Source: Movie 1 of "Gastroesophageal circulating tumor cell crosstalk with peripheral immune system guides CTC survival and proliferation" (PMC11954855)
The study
The authors culture circulating tumour cells from the blood of patients with metastatic gastroesophageal cancer together with the same patient's blood immune cells, establish four tumour cell lines, and characterise them, including by injecting them into zebrafish embryos.

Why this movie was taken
It is part of the test of how these cells behave in a living animal. The host is a Tg(fli1a:EGFP) zebrafish embryo, whose endothelial cells are green. Human tumour cells labelled with CellTracker Deep Red dye (shown red) were injected into the perivitelline space near the sub-intestinal vein plexus at 48 h post-fertilisation; embryos were then kept at 32 °C. Confocal time-lapse, single panel; the text gives 24-39 h post-injection for the time-lapse experiments. No clock or scale bar is visible in the frames shown. The caption is only "Movie 1"; which of the four cell lines was injected, the body region and the frame interval are not stated.

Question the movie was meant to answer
What do the labelled tumour cells do over time, and how do they relate to the green vessels?

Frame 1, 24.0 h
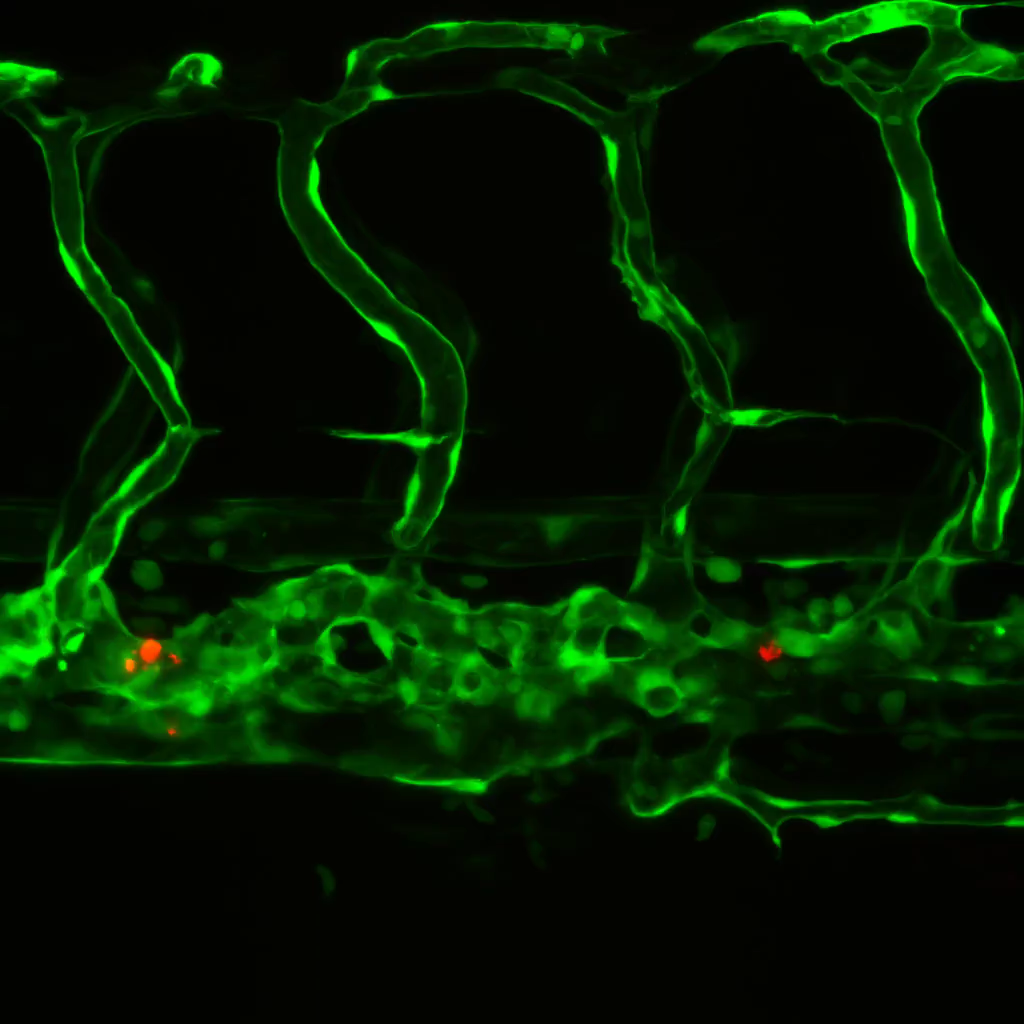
The system is a human tumour graft in the trunk and tail of a living zebrafish embryo about three days old. fli1a:EGFP marks the endothelium. Blood leaves the heart through the dorsal aorta, climbs and returns through the intersegmental vessels, which join along the back, and drains into the caudal vein plexus. This honeycomb of venous channels also houses blood stem cells and macrophages, and in other zebrafish xenografts it is a common place for circulating tumour cells to lodge. The rounded EGFP-positive cells beneath the aorta are probably blood progenitors, and the short spurs midway along the intersegmental vessels probably lymphatic precursors.

The experiment asks whether CellTracker-labelled tumour cells stay put, crawl, leave vessels, divide or die.

At the start, the intersegmental vessels are largely open tubes, and the sparse dye-labelled material lies in two main spots within the plexus region. This looks like tissue behind the gut opening, away from the injection site, so the cells probably arrived in the blood. One spot is a compact round body with smaller pieces beside it, the other an irregular clump. Both are narrower than an intersegmental vessel, small for intact carcinoma cells, so fragments or dye eaten by macrophages are possible. Overlap with EGFP cannot yet separate lumen, wall and tissue.

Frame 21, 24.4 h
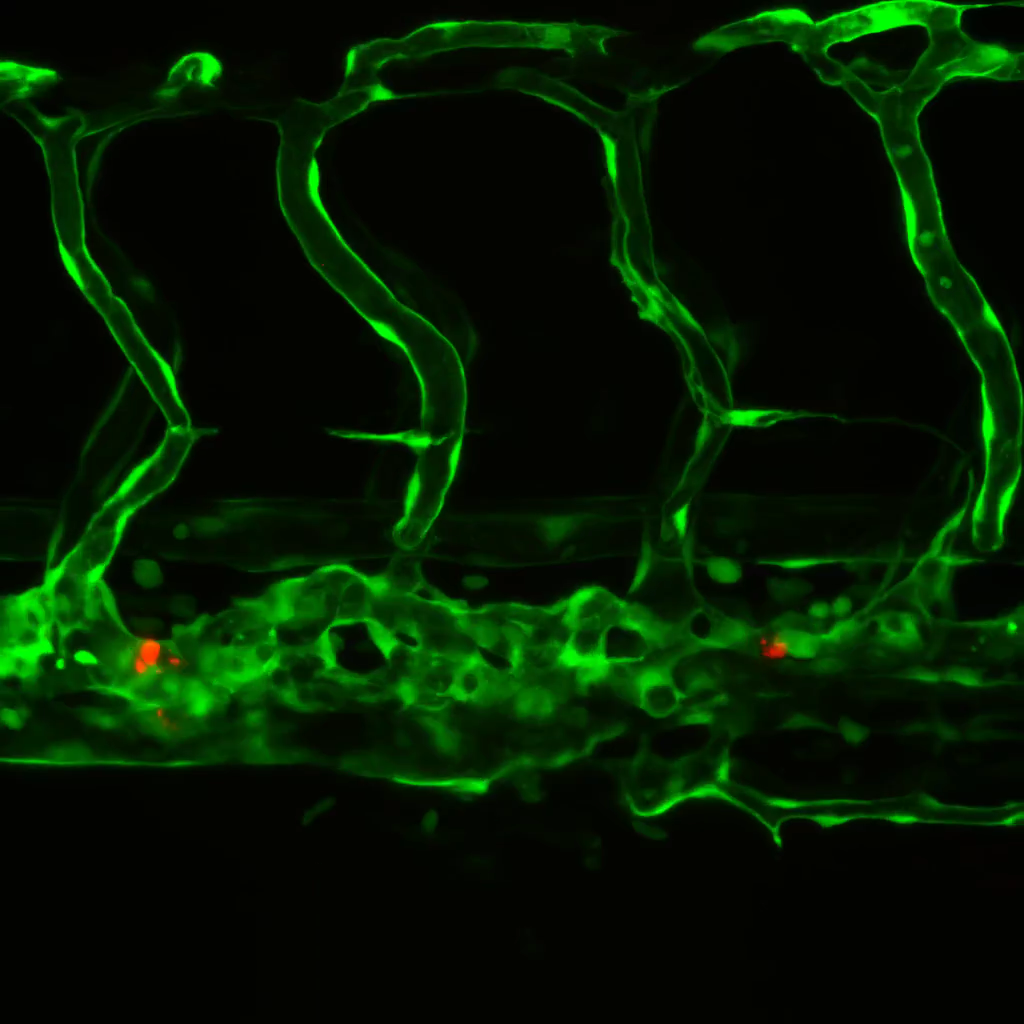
The labelled material stays lodged in the plexus while its small pieces rearrange, which fits local holding rather than transport in flowing blood. The main round body keeps its place against the upper edge of the plexus and becomes slightly longer. The piece beside it, separate before, now touches it, and the speck below has become a short, broken streak. The farther clump shifts only slightly. A tumour cell pulling in its own blebs could do this, but so could a macrophage carrying dye-filled debris. Fusion or division cannot be claimed from simple contact.

The host cells are more mobile. Faint, elongated EGFP-positive cells occupy different positions in the fin tissue below the vein, probably wandering leukocytes, since fli1a:EGFP can also label some blood cells. Small round EGFP-positive cells now appear within one intersegmental vessel, probably blood cells. The vessel framework itself is unchanged, so there is no sign yet of remodelling around the dye-labelled material.

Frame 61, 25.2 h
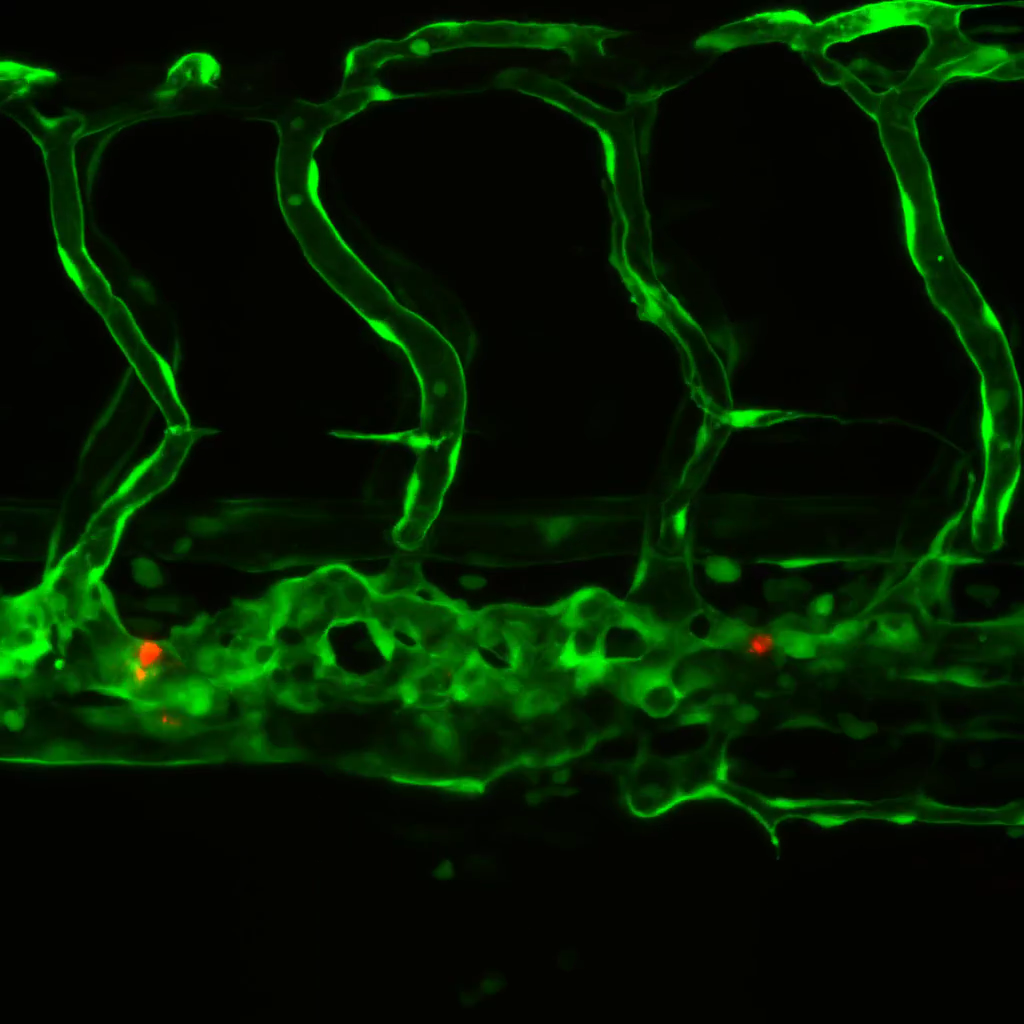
The dye-labelled bodies stay lodged in the plexus but draw together, which points to active handling or rounding up rather than release into flow. The main body first lengthens, with a bright EGFP patch against its side, then rounds up above a small lower lobe where dye and EGFP overlap. The piece on its other flank closes in and then all but disappears, while the speck below persists. The bright EGFP-positive cell that lay nearby vanishes as that patch appears, so a leukocyte may have reached the tumour material, but the sampling is too coarse to prove identity, and overlap alone does not show engulfment. The farther clump becomes rounder and moves less than half an intersegmental vessel's width, slow enough for crawling by a tumour cell or carriage by a macrophage.

Round EGFP-positive cells now occupy a different intersegmental vessel and its dorsal connection, consistent with continuing circulation. Fin cells keep changing position, yet the endothelium shows no sprouting or breach beside the dye.

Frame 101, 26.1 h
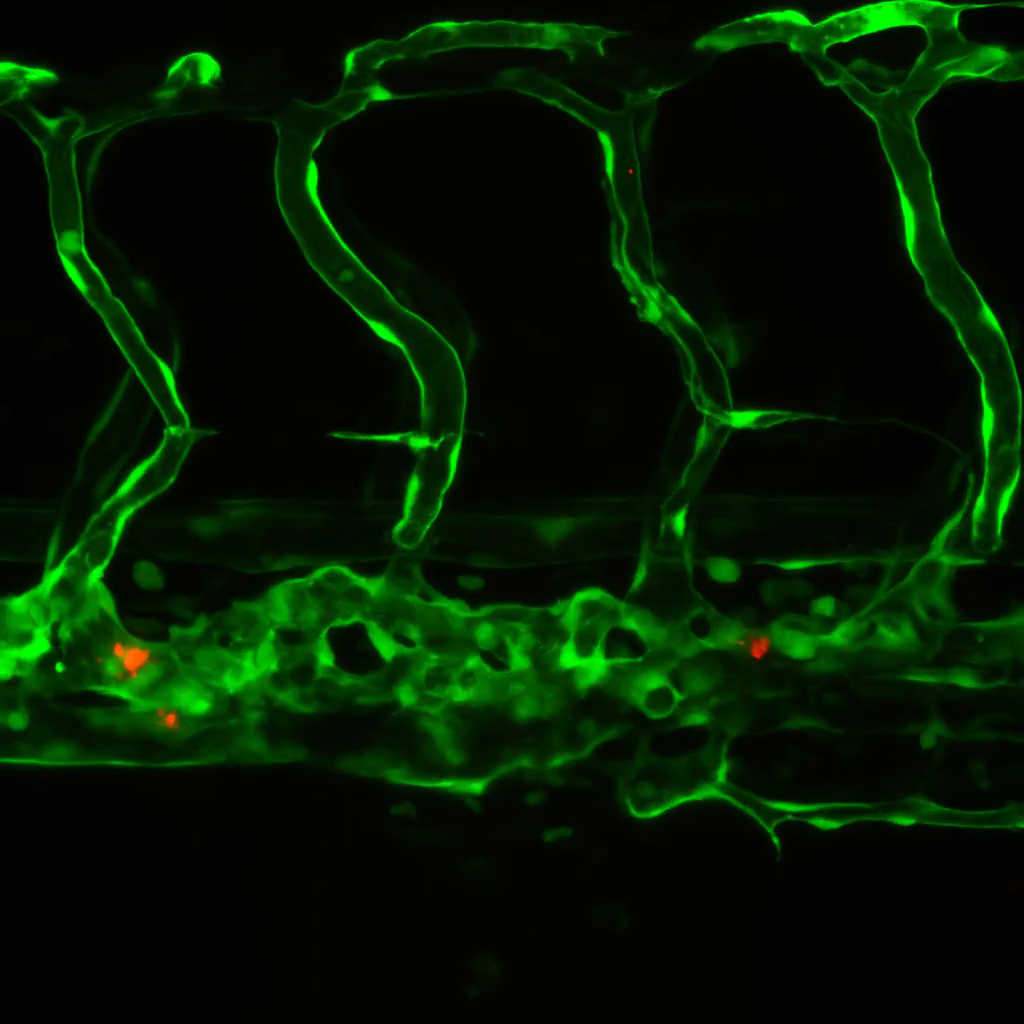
The main dye-labelled body gives up its compact, rounded form and creeps along the plexus, so the earlier drawing-together was a passing shape rather than steady rounding up. It holds its place at first with tiny pieces around it, then shifts about half an intersegmental vessel's width away from the farther clump and becomes lobed, with a small knob on its advancing side. Slow, local movement with changing shape suits a crawling cell: either a small tumour cell that is blebbing, or a macrophage carrying dye. The speck below becomes larger and brighter, by gaining material or by moving into focus, while the farther clump turns irregular without travelling.

Another labelled body appears briefly at the margin of the view within the plexus and is then gone, so some material is less firmly held. A dye point far smaller than a cell lies within an intersegmental vessel's outline, possibly circulating debris, though one sighting could be noise. The endothelium keeps its layout, with no sprouting toward the dye.

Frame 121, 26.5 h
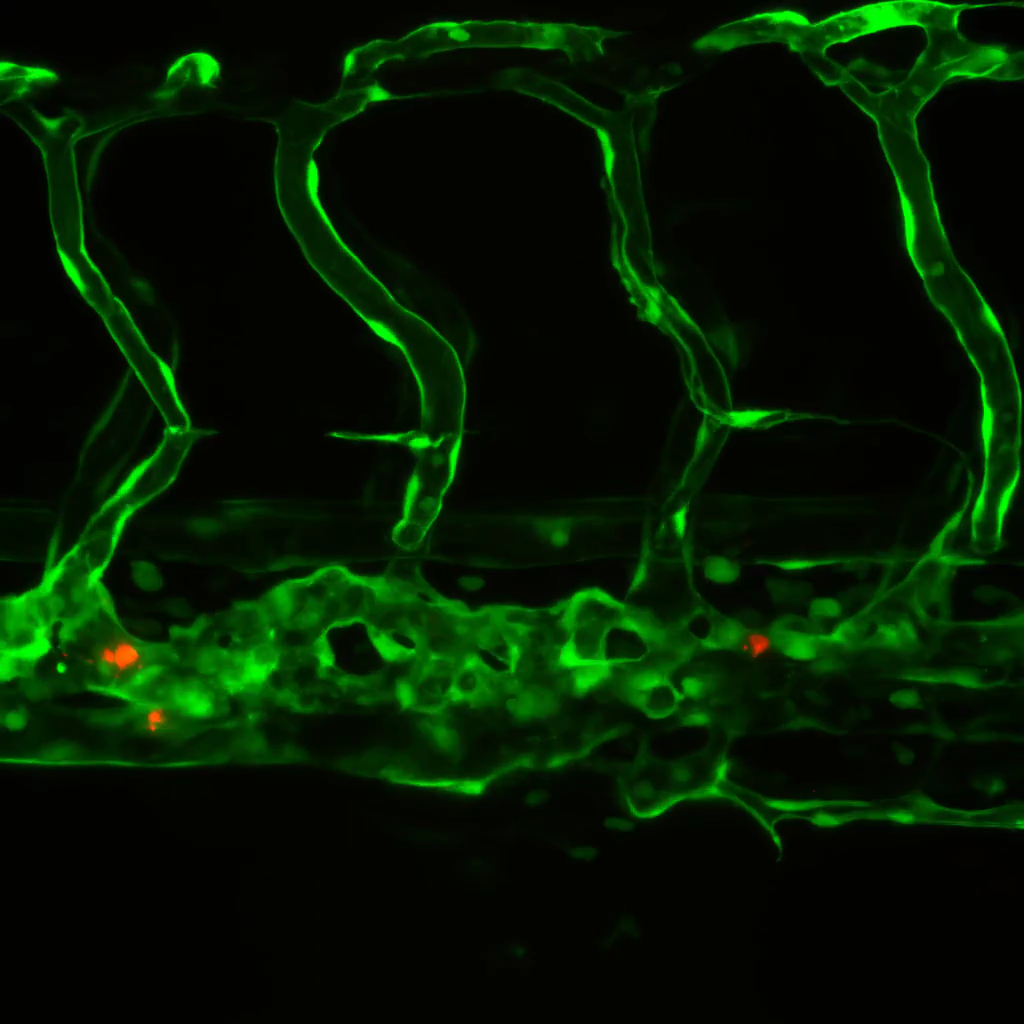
The two dye-labelled bodies nearest each other both creep slowly away from the farther clump, which suggests active crawling or carriage by host cells rather than release into blood. The main body continues its earlier shift by about a quarter of an intersegmental vessel's width and draws in to a rounder shape with a small side lobe. The speck below moves slightly farther, and its satellite piece now lies underneath it. The surrounding vessels and the farther clump hold their places, so whole-embryo drift is unlikely. If the vessels' bends point headward, as is usual, this movement is tailward, against venous return, which argues against flow pushing them. Independent cells or one unseen macrophage remain possible.

Nearby, blood keeps moving: EGFP-positive round cells now occupy the aorta, other intersegmental vessels and the dorsal connection. The tiny dye point inside a vessel has gone, leaving circulating debris unproven. Fin cells change position, while the endothelium stays unchanged beside the dye.

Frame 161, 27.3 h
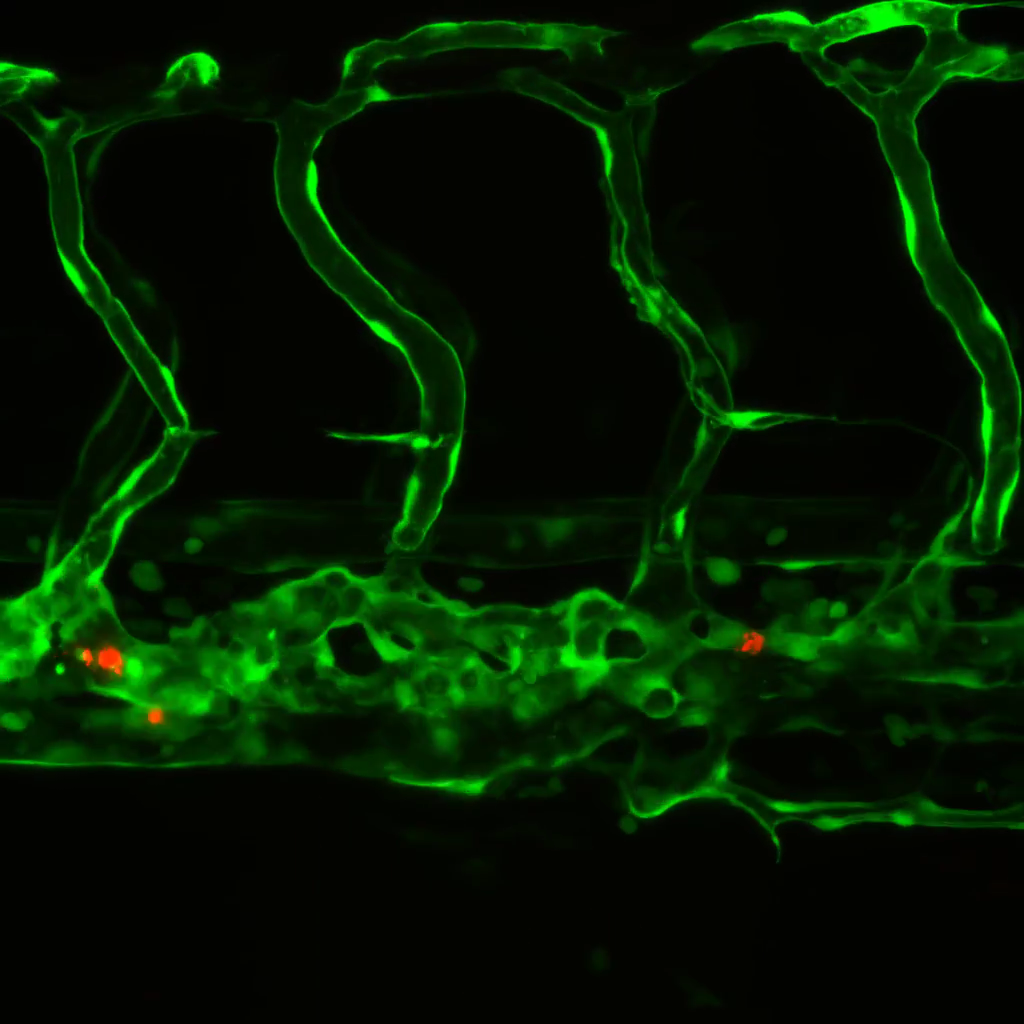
The main dye-labelled body keeps crawling slowly along the plexus, or being carried, and its shape changes are reversible. It first breaks into a lobed cluster, then draws back into a round body about a quarter of an intersegmental vessel's width farther from the distant clump, with a separate piece ahead and a small tail behind. A bright EGFP-positive patch emerges on its trailing side and persists, while the body itself overlaps less with EGFP. Probably the body is sliding off an EGFP-positive cell or vessel wall that lay over or under it, which weakens the idea that such a cell had engulfed it. Blebbing tumour cell and EGFP-negative macrophage both remain possible.

The speck below shifts out and back, ending compact without its satellite. Its independence from the main body argues against one shared carrier. The farther clump rounds briefly, then turns granular with almost no travel. EGFP-positive cells along the aorta and in the fin change position, but the endothelium does not remodel.

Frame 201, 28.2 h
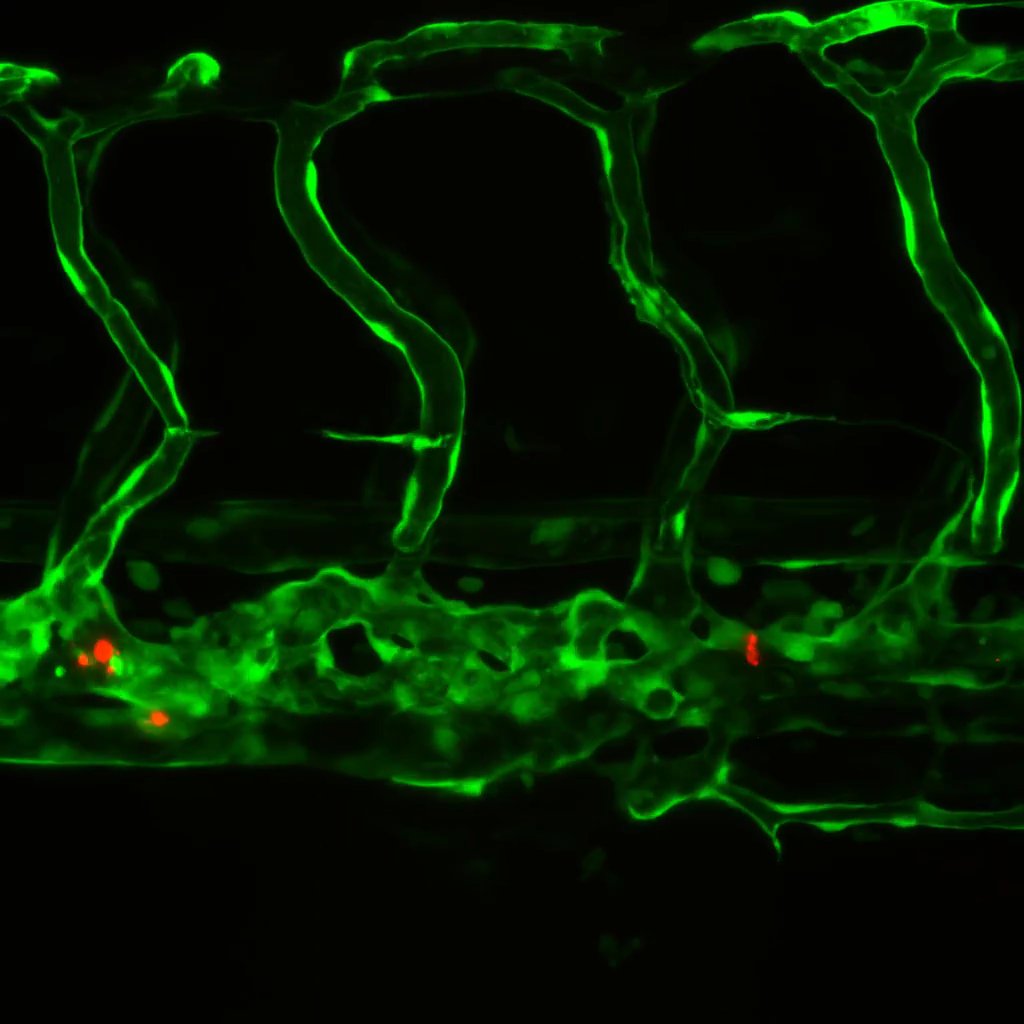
The dye-labelled material stays in the plexus, and its main change is now in shape: the farther clump, mostly stationary so far, first compacts into two lobes, then stretches into a narrow column across the vein's long axis. A cell pulling itself along a wall or through a tight gap could produce this, but so could dye particles rearranging inside a macrophage. Without visible depth, it is not evidence of exit from a vessel.

The main body's advance slows to well under a quarter of an intersegmental vessel's width, with a slight dorsal shift. Its small tail separates, while the EGFP-positive patch stays beside the pair, so the two do not move apart as the earlier sliding suggested. Continued contact with a host cell remains possible. The speck below lengthens without real travel.

A large oval EGFP-positive cell under the aorta stays, while a smaller round one nearby disappears, consistent with anchored and mobile blood cells sharing this niche. The endothelium still shows no response to the dye.

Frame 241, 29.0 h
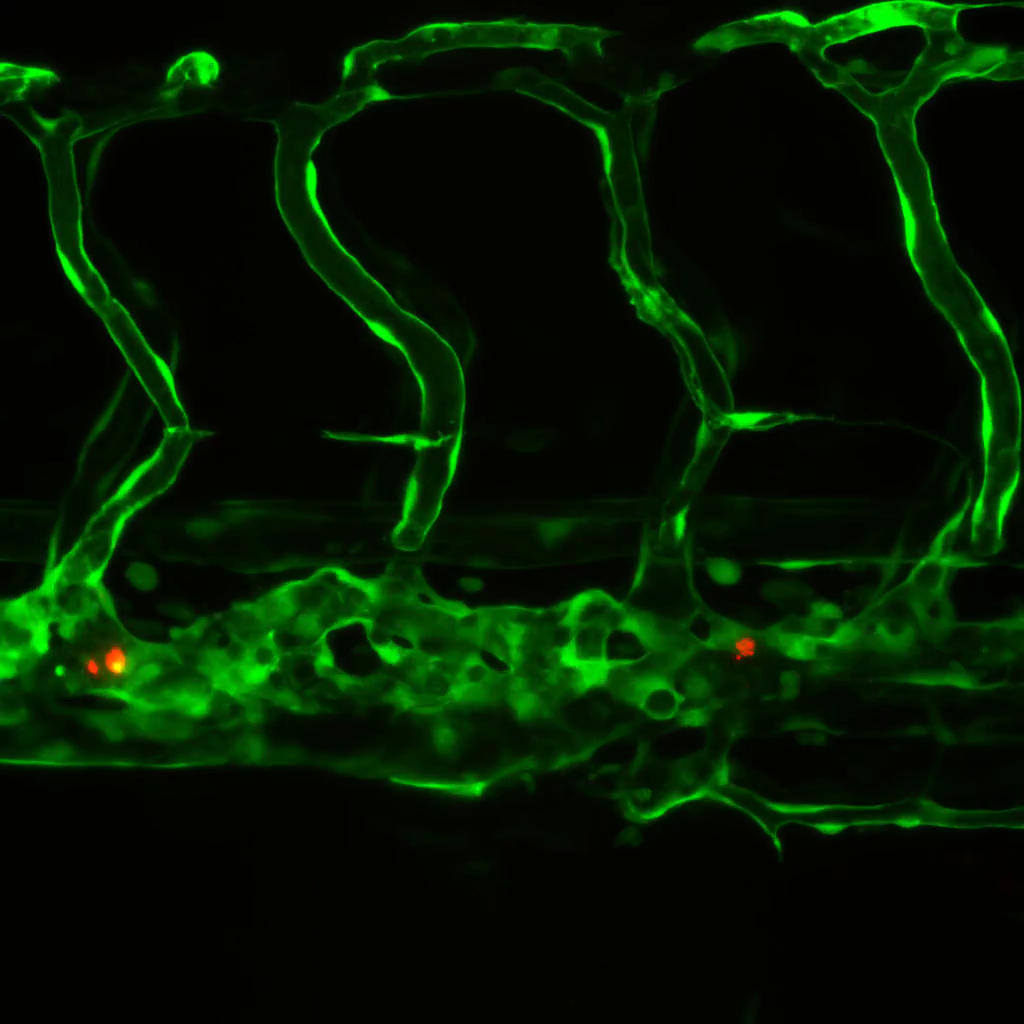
The main dye-labelled body reverses course and creeps back toward the farther clump by about a quarter to a third of an intersegmental vessel's width, while its small neighbour moves with it at nearly constant spacing. Paired travel past stationary vessels suggests that one cell, perhaps a blebbing tumour cell or a macrophage carrying two dye-filled pieces, holds both. The EGFP-positive patch stays put while the body moves over it, so the new overlap fits contact or stacking in depth better than engulfment. This back-and-forth movement weakens the earlier idea of a sustained tailward crawl.

The speck below, held in place for hours, becomes larger and lobed, then disappears in under half an hour. Release into flow or movement out of the imaged depth could explain that; its death was not seen. The farther clump gives up its column shape and rounds into a granular body almost in place, so the stretching was not committed escape. Round EGFP-positive cells pass transiently through two intersegmental vessels, consistent with continuing circulation, and the endothelium does not remodel.

